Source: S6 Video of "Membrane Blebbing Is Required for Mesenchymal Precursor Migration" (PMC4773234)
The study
The authors isolate mesenchymal precursors from explants of adult C57BL6 mouse heart, adipose tissue and skeletal muscle. They examine the cells' shape, surface protrusions and movement in vitro, on different matrices and with or without blebbistatin, a myosin II inhibitor.

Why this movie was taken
It is one of three long-term recordings, one per tissue source, made to watch the cells' edges and movement live. This one shows skeletal muscle precursors, with no drug mentioned, on an uncoated surface, 24 h after seeding. It is a single greyscale transmitted-light view (phase-contrast in appearance) with no fluorescent marker, 20x objective, on a Nikon Eclipse Ti. Images were taken every 5 min for 2 h and joined with a 0.4 s gap, so each original image spans several file frames and some frames may be repeats or blends. No clock or scale bar is visible in the frames seen; the black side bands are only borders.

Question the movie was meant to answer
How do muscle precursors change shape and position over 2 h, and what protrusions, if any, form at their edges, and where?

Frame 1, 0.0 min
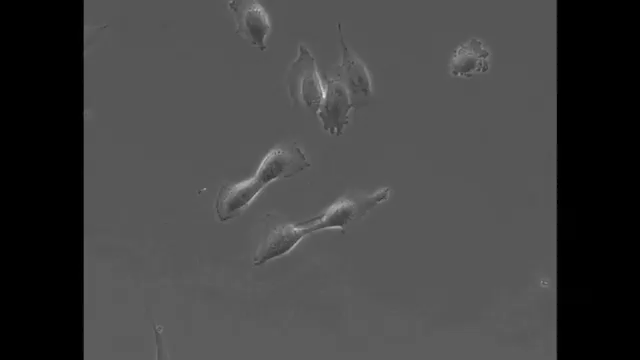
These are mesenchymal precursors from adult mouse skeletal muscle, a day after seeding on an uncoated surface and sparse enough to have free edges. Cells like these generally move by extending an edge, gripping the substrate and using actomyosin to pull the body and rear forward. The edge can be pushed out by actin polymerization, giving flat lamellipodia or thin filopodia, or by cytoplasmic pressure where membrane lifts off the cortex, giving rounded blebs. Blebbing depends on myosin II contractility, which is why the study uses blebbistatin elsewhere; this untreated recording asks which protrusions form, and where.

Most cells are already attached and polarized. Two dumbbell-shaped units each have two thick bodies joined by a narrower bridge, with thin, flattened lamellae at their outer ends. They are probably pairs of cells, either recent daughters or neighbours in contact, though a single stretched cell cannot be excluded. In the cluster above, one cell has a scalloped margin with short, blunt projections, while its neighbours taper into tails, one long and thin. A separate compact cell is ringed by rounded lobes, suggesting blebbing and weak spreading, or possibly poor health. A still frame cannot show which edges are advancing or retracting.

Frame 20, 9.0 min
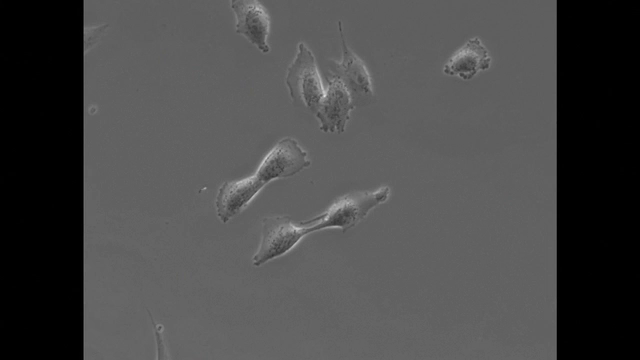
The precursors are remodelling their edges while their bodies stay almost in place, so protrusion is running ahead of net migration. The isolated compact cell changes most: its ring of lobes is replaced by a more angular outline drawn out on one side, still edged with small knobs. That reshaping makes poor health less likely, and suggests a live, contractile cell gaining grip in places. In the cluster, the scalloped cell keeps blunt projections at its free end, and its neighbour keeps its long tail, probably still anchored.

In the upper dumbbell, the pointed, beaded outer lamella fills out into a rounder, smoother front with knobs left mainly near one corner. Both dumbbells keep their bridges, and a sharp boundary crosses the upper one's waist, which favours two cells in contact. The knobs at free margins are probably blebs, though ruffles or retracting tips could look similar. In other cells a bleb swells for 10-30 s and retracts over 1-2 min (PMC4632591), so images 5 min apart would miss the whole cycle. The sharper internal granules reflect clearer image compression, not a cellular change.

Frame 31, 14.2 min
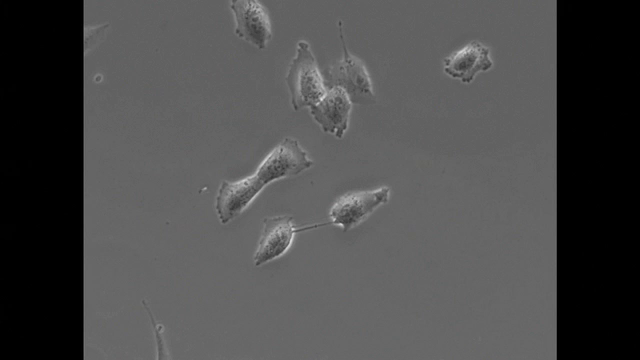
The lower pair is pulling apart. The two bodies first share a single stout bridge after the second strand beside it disappears. Their inner ends then withdraw and round up, leaving a taut, thin link that looks double near one body. Because their outer tips barely move, cytoplasm is being drawn back toward anchored ends, probably by actomyosin contraction. This strengthens the two-cell reading. The link could be a retraction fibre between neighbours or the last bridge between daughters. A single dark bead partway along it resembles a midbody and leans toward daughters, but nothing marks its composition.

The upper pair keeps its broad bridge and the boundary across it. Its rounded front becomes concave between pointed corners, as expected if the edge is under tension between adhesions.

In the cluster, the scalloped cell slips out from between its neighbours, free end first, its blunt projections gathering at the tip. This small net displacement suggests that the knobbed end is leading. The neighbour's long tail stays put.

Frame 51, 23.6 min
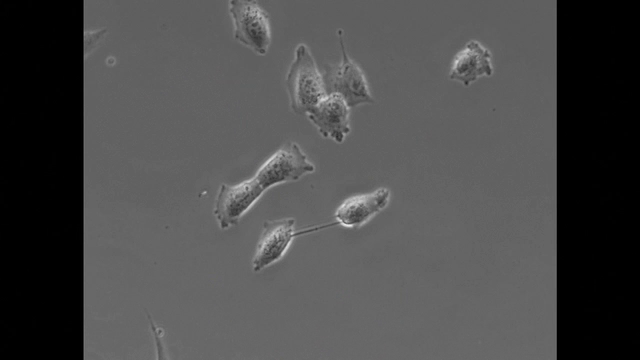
The precursors are still mostly remodelling in place, and contraction now dominates over advance. In the lower pair, the upper body keeps drawing in its inner end: a small spur there disappears first, then the end rounds up and the link lengthens. Its outer tip stays put and swells into a knobbed cap, perhaps as contraction drives cytoplasm forward. The partner barely moves, so the separation is one-sided. The dark bead on the link holds its place on the substrate while the arm toward the withdrawing body lengthens most. A lone, persistent bead is what a midbody would look like, though a stuck thickening is possible.

In the cluster, the long tail shortens slightly and ends in a small bulb, so its anchorage is probably starting to give. The scalloped cell's tip changes from short parallel fingers to rounded knobs, but it makes no clear net advance once field drift is discounted.

The upper pair's front hollows further between two horns. The isolated cell withdraws its drawn-out side and becomes compact again, so the grip I inferred earlier was temporary. Its knobs keep changing, consistent with blebbing, though single blebs cannot be followed at 5 min spacing.

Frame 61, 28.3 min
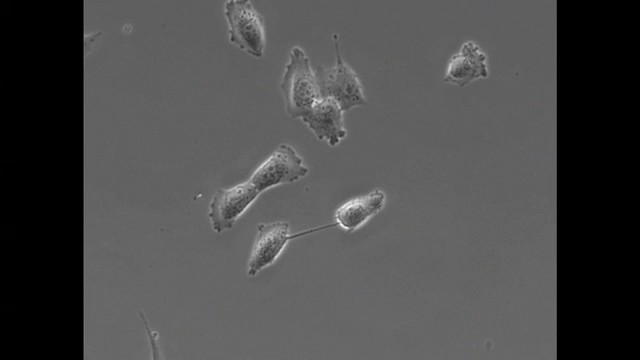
The precursors now push their free edges out again while staying in place, so the earlier hollowing was one phase of edge cycling rather than lasting retraction. In the upper pair, the concave front between its two horns fills to a rounded, beaded margin, and the concave edge at the opposite end also bulges outward. Protrusion at both far ends makes little net travel likely for the pair. Its waist keeps its width, with a sharp boundary across it, as expected for two cells in contact. Local actin growth, pressure-driven blebs or both could refill these edges.

In the lower pair, the upper body again draws in its inner end while its outer tip holds. The link lengthens and now looks like a single thin strand, so it is probably being stretched.

The isolated cell gathers its rounded lobes on one side and leaves the opposite margin smoother and angular, suggesting that its blebbing is becoming polarized. The cluster's scalloped cell keeps its knobbed tip without clear advance, and the long tail still holds.

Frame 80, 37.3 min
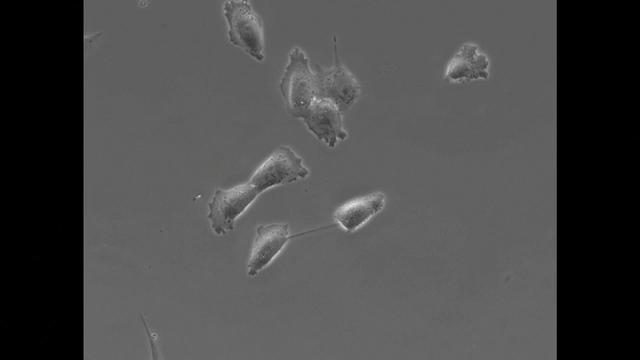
The precursors keep reshaping in place, now by redistributing cytoplasm between held points. In the lower pair, the upper body loses the neck behind its knobbed cap and becomes an even wedge. Its rounded inner end squares off, but the link hardly lengthens, so one-sided withdrawal has paused, perhaps because tension and anchorage now balance. The fainter link cannot be read as thinning, because the focus has softened, which also explains the loss of granule contrast.

In the cluster, the tailed cell withdraws the pointed corner opposite its tail and rounds up. Its tapered tail base also empties, leaving a thin thread whose tip still holds; probably contraction has released one adhesion but not the other.

The upper pair's beaded ends become more scalloped, with small points between shallow arcs. The isolated cell's bead-like knobs give way to two broader, coarser lobes on the same side, one with a flat, ragged end. Small blebs may have merged or flattened there, though blebs and ruffles remain hard to separate. These changes fall within one recorded step, so their order is unresolved.

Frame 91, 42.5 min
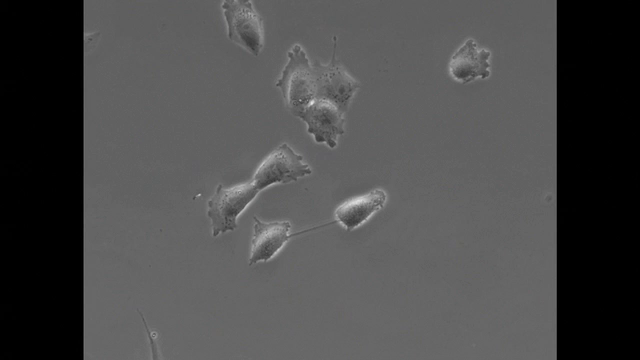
The precursors let go of some anchored points while probing from others, so turnover of adhesions now shapes them more than travel does. The upper pair's waist, broad until now, pinches by roughly 40% in the later part of the interval, at the boundary between the two bodies. Their opposed fronts are probably pulling on a weakening contact. In the lower pair, the previously quiet partner withdraws its outer tip toward its body, mostly in the later part too, and draws out a sharp spike at another corner. Its body shortens and thickens as the link stays about the same length. Probably the tip's adhesions gave way under myosin tension while actin-driven extension or a persisting adhesion made the spike. The other body regains a narrow, lobed cap, so its even wedge was temporary.

The isolated cell pulls in its angular corner and rounds up there, while lobes persist on the opposite side and reach slightly outward. This supports polarized protrusion with rear withdrawal, though the shift is small. In the cluster, the tailed cell repoints its side corner and its tail still holds. The scalloped cell rearranges its knobs without clear advance.

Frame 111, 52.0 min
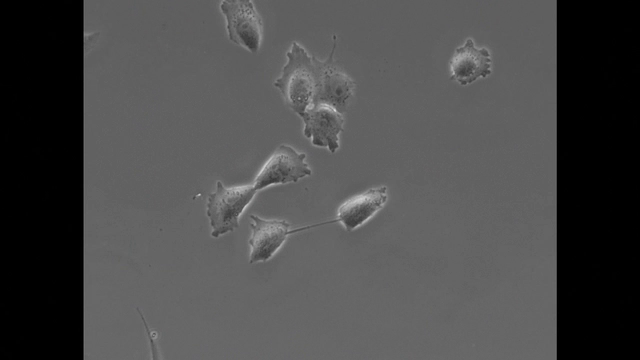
The scalloped cell in the cluster is creeping out, knobbed end first. Its tip pushes out as two blunt lobes separated by a notch, while its rounded rear, marked by a brighter rim, withdraws from the neighbours. Front and rear each move by somewhat under a tenth of the cell's length, so this is a small body displacement as well as edge cycling, probably rear contraction coupled to a gripping front. The tailed neighbour draws in its side corner, and its emptied tail base refills into a taper while the tip holds, so release there was not progressive.

In the upper pair, the pinch tightens until both inner ends taper to a nearly point-like junction, probably under opposing pulls. In the lower pair, the partner's spike becomes a blunt knob and the other body's narrow cap broadens into a scalloped edge. The link persists with little lengthening.

The isolated cell rounds centrally and regains knobs around most of its margin without moving away, so the polarity I inferred earlier was temporary.

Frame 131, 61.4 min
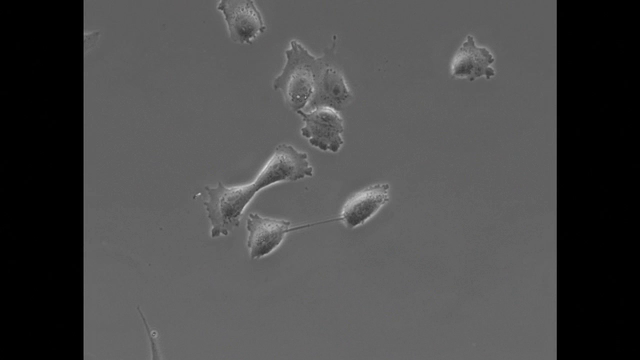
The precursors ease one constriction and redistribute their protrusions. In the upper pair, the nearly point-like waist partly reopens over two recorded steps, to about two thirds of its width before the pinch, and the bright marks at the boundary fade into a smooth bridge. The far ends stay extended and one spreads a flatter, knobbed corner. Cytoplasm probably flows back as local contraction eases; a shared cytoplasm or two neighbours spreading back along their contact would look alike.

The scalloped cell nearly stalls. Its two-lobed tip becomes a wider row of knobs without advancing, while a pointed strand still reaches its neighbour, perhaps acting as a tether. The tailed cell draws in its side margin, and its tail fades while the tip holds. Its nucleus has meanwhile shifted steadily toward the neighbour, by almost half a body length since the start, so its body has moved although its anchor has not.

At the field's edge, another cell rapidly withdraws a smooth, tapered end into a blunt, knobbed one, consistent with adhesion release followed by blebbing. The isolated cell repolarizes into a wedge, its lobes again gathered on one side. In the lower pair, the upper body edges slightly outward and the link persists.

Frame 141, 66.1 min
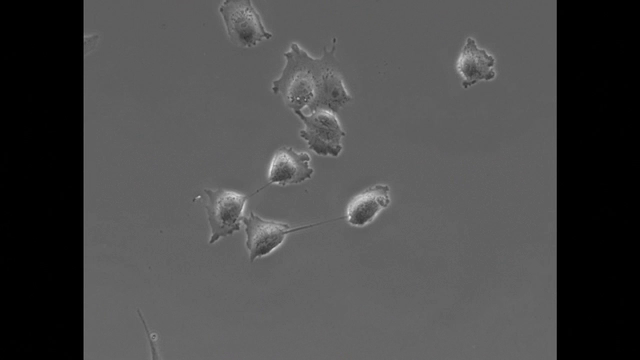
The upper pair has abruptly pulled apart. Within one recorded step, both cells withdraw the tapered arms that formed their bridge and round up against their outer ends, leaving a thin, straight link. The lobed outer front of one cell and most of the other's outer corners hold, so actomyosin contraction probably drew cytoplasm toward anchored fronts once the inner attachments gave way. This repeats the lower pair's separation, but from both sides, and makes two cells per unit the clear reading. A single dark bead sits on the link just where the pinched waist had been, as on the lower link. Both links therefore look like late division bridges carrying a midbody, though a retraction fibre with a knot is not excluded.

In the lower pair, the upper body again draws in its inner end, lengthening the link, and forms a rounded lobe at its outer tip; its partner now almost meets the nearest member of the upper pair. The scalloped cell inches forward and compacts its knobs, while its strand still reaches its neighbour across a widening gap. The isolated cell withdraws its smooth side and extends a new corner. The cell at the field's edge, recently blunted, draws out a point again.

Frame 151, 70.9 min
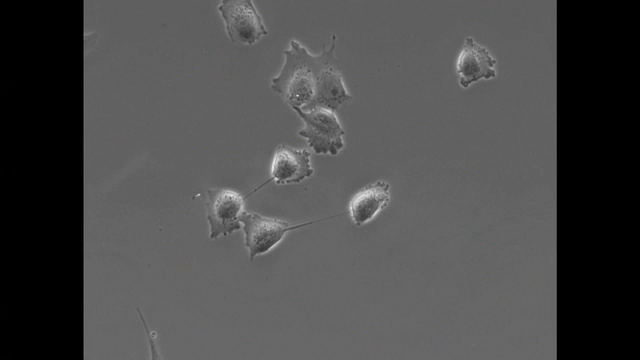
The upper pair keeps separating after its abrupt break, but more slowly. Both cells draw their inner ends in further, and the straight link lengthens on both sides of its fixed bead rather than snapping. One cell rounds its inner corner and pulls its long outer point back into a knobbed margin, so the outer anchors are not all holding. Continued actomyosin contraction probably drives this while the link stays attached. The same cell now touches the lower pair's spreading partner, so two pairs are joined by contact.

Several free margins change from coarse lobes to finer beads or serrations: the outer front of the upper pair's other cell, the isolated cell, and the lower pair's upper body, which loses its rounded lobe. Large blebs have probably retracted as smaller blebs or actin ruffles formed; slightly sharper focus may exaggerate this. That upper body also draws in its inner end again.

The scalloped cell's knobs separate without net advance, and the gap behind it narrows to a crescent as its strand broadens. The widening I noted there did not continue, so this cell is still tethered.

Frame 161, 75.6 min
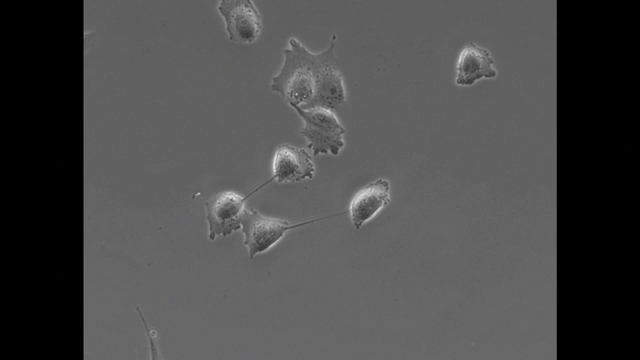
The precursors now mostly release side corners and round up there, with little travel; all of this falls within one recorded step, so its order is unresolved. The tailed cell pulls its side corner into a smooth flank while its tail tip holds. The cell at the field's edge retracts the point it had redrawn, and one cell of the upper pair loses an outer corner as another ends in a blunt knob. Local adhesions probably gave way under cortical tension while others kept their grip.

The upper pair's link persists and lengthens only slightly, so separation has nearly paused. The other member keeps a beaded outer front around its compact body. In the lower pair, the upper body draws out a small point at its previously rounded corner without stretching the link.

The scalloped cell withdraws knobs from one flank but keeps those at its tip, while its tether thickens into a taper, so it remains held. The isolated cell shortens its apex and gathers knobs along a broader base.

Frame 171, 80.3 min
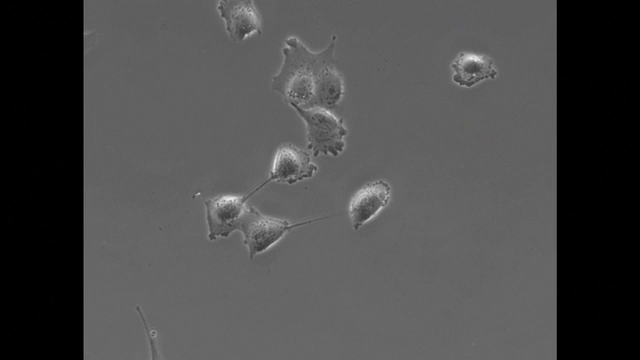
The precursors move their protrusions to new parts of the margin, again without clear travel and within one recorded step. The scalloped cell regains knobs on the flank that had lost them, lengthens those at its tip and smooths its opposite side, while its tether holds. Which part of its edge protrudes is therefore changeable, probably as cortical contractility and adhesion shift locally. The isolated cell pulls in its apex, becomes low and broad, and carries knobs around most of its margin, so its wedge polarity is lost again.

In the upper pair, one member draws its beaded front toward a knobbed corner. The other flattens its rounded top between corners, and the cleft between it and the lower pair's partner fills in, leaving the two cells under one smooth arch. Their contact has broadened, and the arch is what a shared margin under tension between adhesions would form. The upper link persists. The lower pair's link now fades just before the upper body; it may be thinning, detaching or leaving focus, and neither body recoils. The cell at the field's edge redraws a corner.

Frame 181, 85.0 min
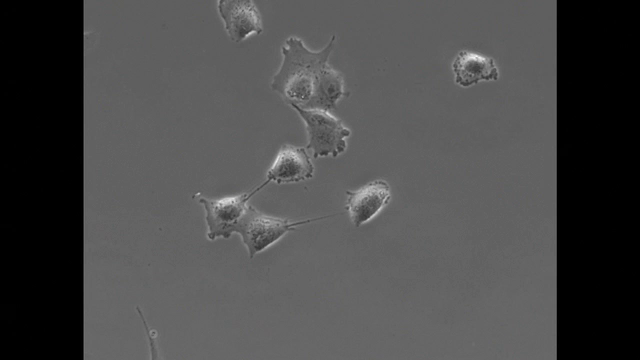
The precursors again trade protrusions around their margins, within one recorded step and with little travel. In the upper pair, one member withdraws its knobbed corner and the leading part of its beaded front, becoming compact. Its partner draws out a horn at its outer corner and a short point beside the link, which keeps about the same length. Probably the first cell's front lost grip while local actin growth, or cytoplasm flowing along held points, extended the other's corners.

In the lower pair, the upper body sprouts small spikes and knobs near the link and blunts its lower tip. The link remains faint but can be traced almost to the body, and neither cell recoils, making detachment less likely.

The scalloped cell shortens its finger-like tip knobs and enlarges rounded ones on its flank, perhaps blebs, as its tether holds. The tailed cell redraws a pointed side corner, so its smooth flank was temporary. The isolated cell hollows one margin and gathers rounder knobs elsewhere.

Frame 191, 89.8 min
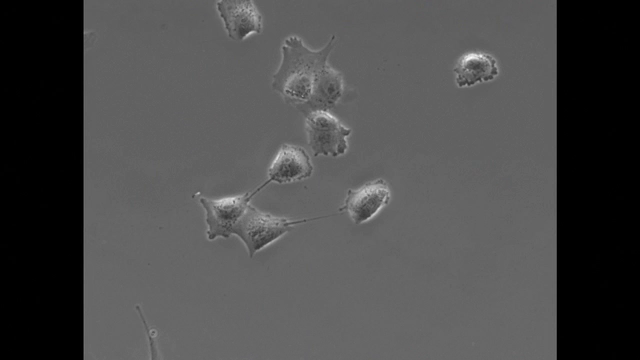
The scalloped cell has lost its tether. Within one recorded step its pointed strand withdraws from the neighbours and the rear rounds into a thick, bright-rimmed dome, while the knobbed tip stays put. The rear adhesion probably failed under myosin-driven tension, letting cortex and cytoplasm recoil toward the gripping front. A faint film between it and the cluster could be a trailing remnant or a neighbour's lamella. Release has not yet produced advance: the large flank knobs shrink into a pointed corner.

The tailed cell withdraws its side spike, leaving a very faint veil there, perhaps a thin lamella, and its tail tip holds. The isolated cell repolarizes, becoming a smooth, bright dome on one side with knobs along the opposite margin.

In the lower pair, the link now reaches a small knobbed extension of the upper body, confirming that it remains attached. The upper pair's link persists, and its compact member's beaded front becomes smoother.

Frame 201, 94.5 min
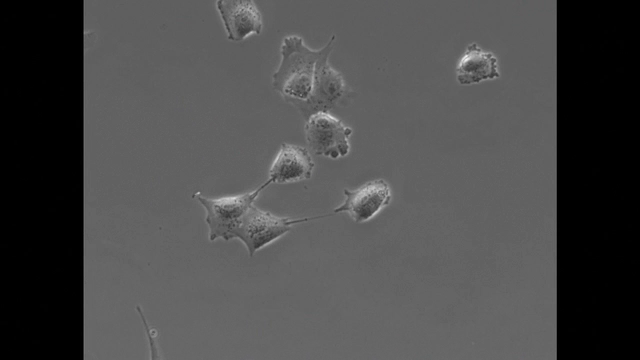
The precursors are rebuilding protrusions after last interval's recoil, again within one recorded step. The released scalloped cell swaps its pointed flank corner and jagged tip for several round, dark-edged lobes. Their smooth, spherical shape makes these the most convincing blebs so far, probably inflated by myosin-driven pressure where the front's cortex is weak. Its tip edges outward only slightly, so losing the tether has not started a run.

The isolated cell reverses its polarity: knobs erupt from the side that was a smooth dome, while the opposite margin flattens and loses its deep lobes.

Both pairs extend along their links. The lower pair's upper body draws its small knob into a tapered arm and sprouts a second spike nearby, while one upper-pair member lengthens its taper toward its partner. The exposed links shorten although the bodies barely move, so cytoplasm or new actin is probably advancing along strands still under hold. In the cluster, the tail tip and side veil hold. Dark granules enter the film beside the released cell's dome, so it is the tailed neighbour's lamella spreading into the vacated gap rather than a remnant of the tether.

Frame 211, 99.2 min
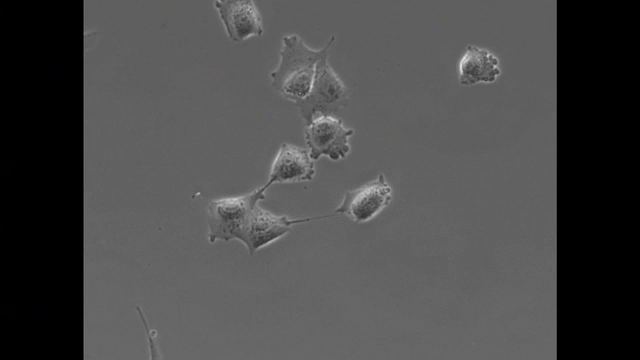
The horned member of the upper pair has lost its outer anchorage. Within one recorded step its long horn withdraws into a nearly straight flank. The small bright particle just beyond the lost tip has sat on the substrate since the recording began; the horn had grown out to it, and the release leaves it undisturbed. Adhesion probably failed under myosin-driven tension, but the body barely shifts. On the opposite side, its arm toward the partner sprouts short knobs while the link persists.

The scalloped cell draws in its rear dome slightly, and its round lobes give way to smaller knobs and short spikes around most of its margin. Such quick loss of the lobes supports blebs. A pale, round swelling appears at its rear, perhaps another bleb, so protrusion is less polarized and no run has begun. One corner now reaches the upper pair's compact member.

The lower pair's upper body absorbs its second spike into a broader taper and raises a new one at its far end. The tailed cell's veil disappears as its side becomes angular, while its tail tip holds. The isolated cell gathers rounder lobes on one side, leaving the other smooth.

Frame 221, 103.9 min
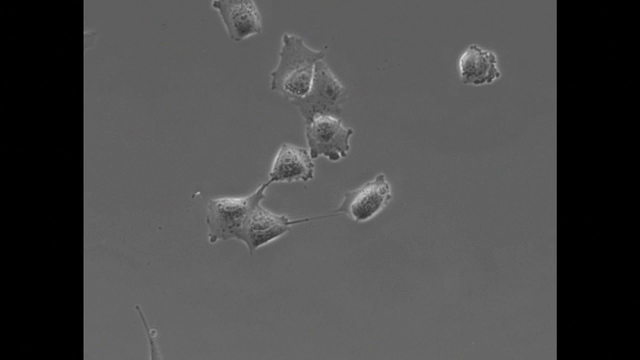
The tailed cell's long anchor, held through every earlier note, has failed. Within one recorded step the tail recoils to a blunt corner. Its end bulb, fixed in place for over an hour, is now a dark speck partway back toward the cluster, and a very faint thread still runs to the old anchor point, like a retraction fibre. The tip's adhesion probably gave way under sustained myosin-driven tension. The left neighbour's lamella has come to share the tail's base, so both cells may have been pulling on it. The body barely moves in this step.

The scalloped cell is spreading instead of rounding up. Its knobbed flanks become smooth or hollowed edges strung between fewer corners, while dark knobs remain only at the tip and corners. Flat lamella has probably filled in between adhesions as blebs retracted, which partly restores its polarity.

The lower pair's upper body widens its far spike into a blunt lobe and smooths its taper toward the link into a thin web. The upper pair's arm likewise loses its short knobs and broadens, and both links persist. The isolated cell replaces coarse lobes with finer knobs while its smooth side holds.

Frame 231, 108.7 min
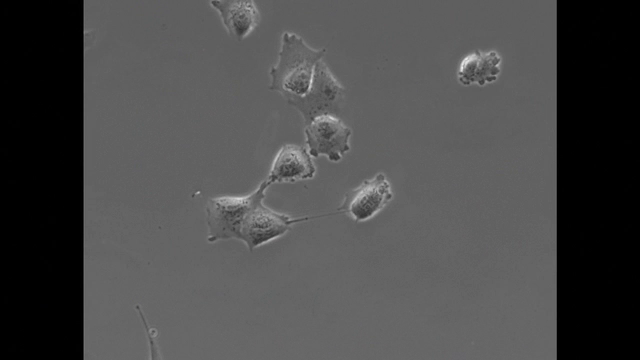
The precursors contract and reset their edges again within one recorded step, without clear travel. The isolated cell changes most. It draws in its upper margin, becoming low and broad, and its finer knobs give way to coarse, round lobes around most of its outline beside a bright dome. Cortical contraction has probably raised internal pressure and inflated blebs where adhesion is weak, though single blebs still cannot be followed.

The cell at the field's edge pulls in a corner, so its broad end narrows to a point, probably after a local adhesion failed. The scalloped cell withdraws its side knob and smooths that flank, while keeping dark knobs at its tip. The upper pair's compact member rounds its apex.

In the lower pair, the web beside the link becomes ragged and smaller, but the link and far lobe hold. In the cluster, the tail's dark bulb is drawn further in and meets the neighbour's blunt corner, while the faint thread to the old anchor still shows. The bulb was therefore never a free remnant, and recoil is continuing.

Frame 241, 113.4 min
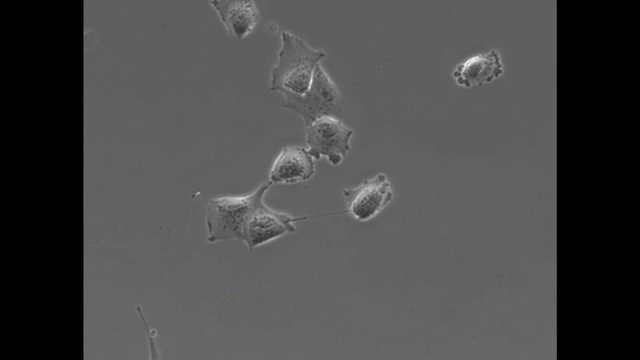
The precursors again move their protrusions to new sites, within one recorded step and without clear travel. The isolated cell changes most: its broad, lobed body becomes a spindle with a central bright dome, and small round knobs gather mainly at its two ends. Cortical tension has probably reshaped the body while blebs persist where the cortex is weak. Opposed clusters of protrusion give it no single front.

In the lower pair, the upper body loses the ragged web beside its link and extends a narrow, knob-tipped spike nearby, while its partner adds a short point beside the link's base. The link holds.

The upper pair's compact member draws its tapered corner into a rounder body, leaving a thinner connection to its partner, probably by contraction against a held link. The scalloped cell draws out a side corner and keeps dark knobs at its tip. In the cluster, the tailed cell's left neighbour loses small knobs along its outer flank, which becomes a smoother, hollowed edge between corners. The cell that lost its tail keeps sliding: its nucleus, stalled before the release, shifts further toward that neighbour as its lamella spreads past it.

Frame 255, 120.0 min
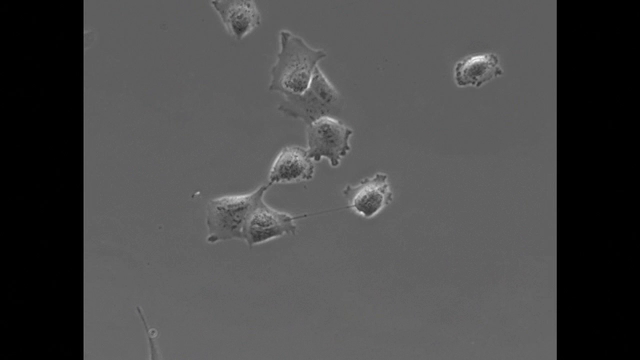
The precursors end the recording still exchanging one kind of protrusion for another within one recorded step. In the lower pair, the upper body contracts from an oval into a compact dome, and the round lobes on its far side give way to a flatter, jagged fringe reaching toward its side spike. Blebs have probably retracted while thin lamella spread between small adhesions. Its partner fans out a fringed lamella around the base of the link, which holds, its bead still in place.

The scalloped cell replaces its large rounded tip knobs with narrower, finger-like ones and adds small knobs along its flank. The isolated cell shortens from a spindle into a blunter oval whose round knobs line one end, so its two-ended shape was temporary. In the cluster, the tailed cell's thin side lamella widens outward, and its nucleus has moved nearly a fifth of a body length since the tail let go. The upper pair's formerly horned member swells a corner into a dark knob.

Over two hours edges turned over far faster than bodies moved. The scalloped and tailed cells nevertheless shifted by half a body length or more, probably because weak, changing fronts still pulled slightly one way.

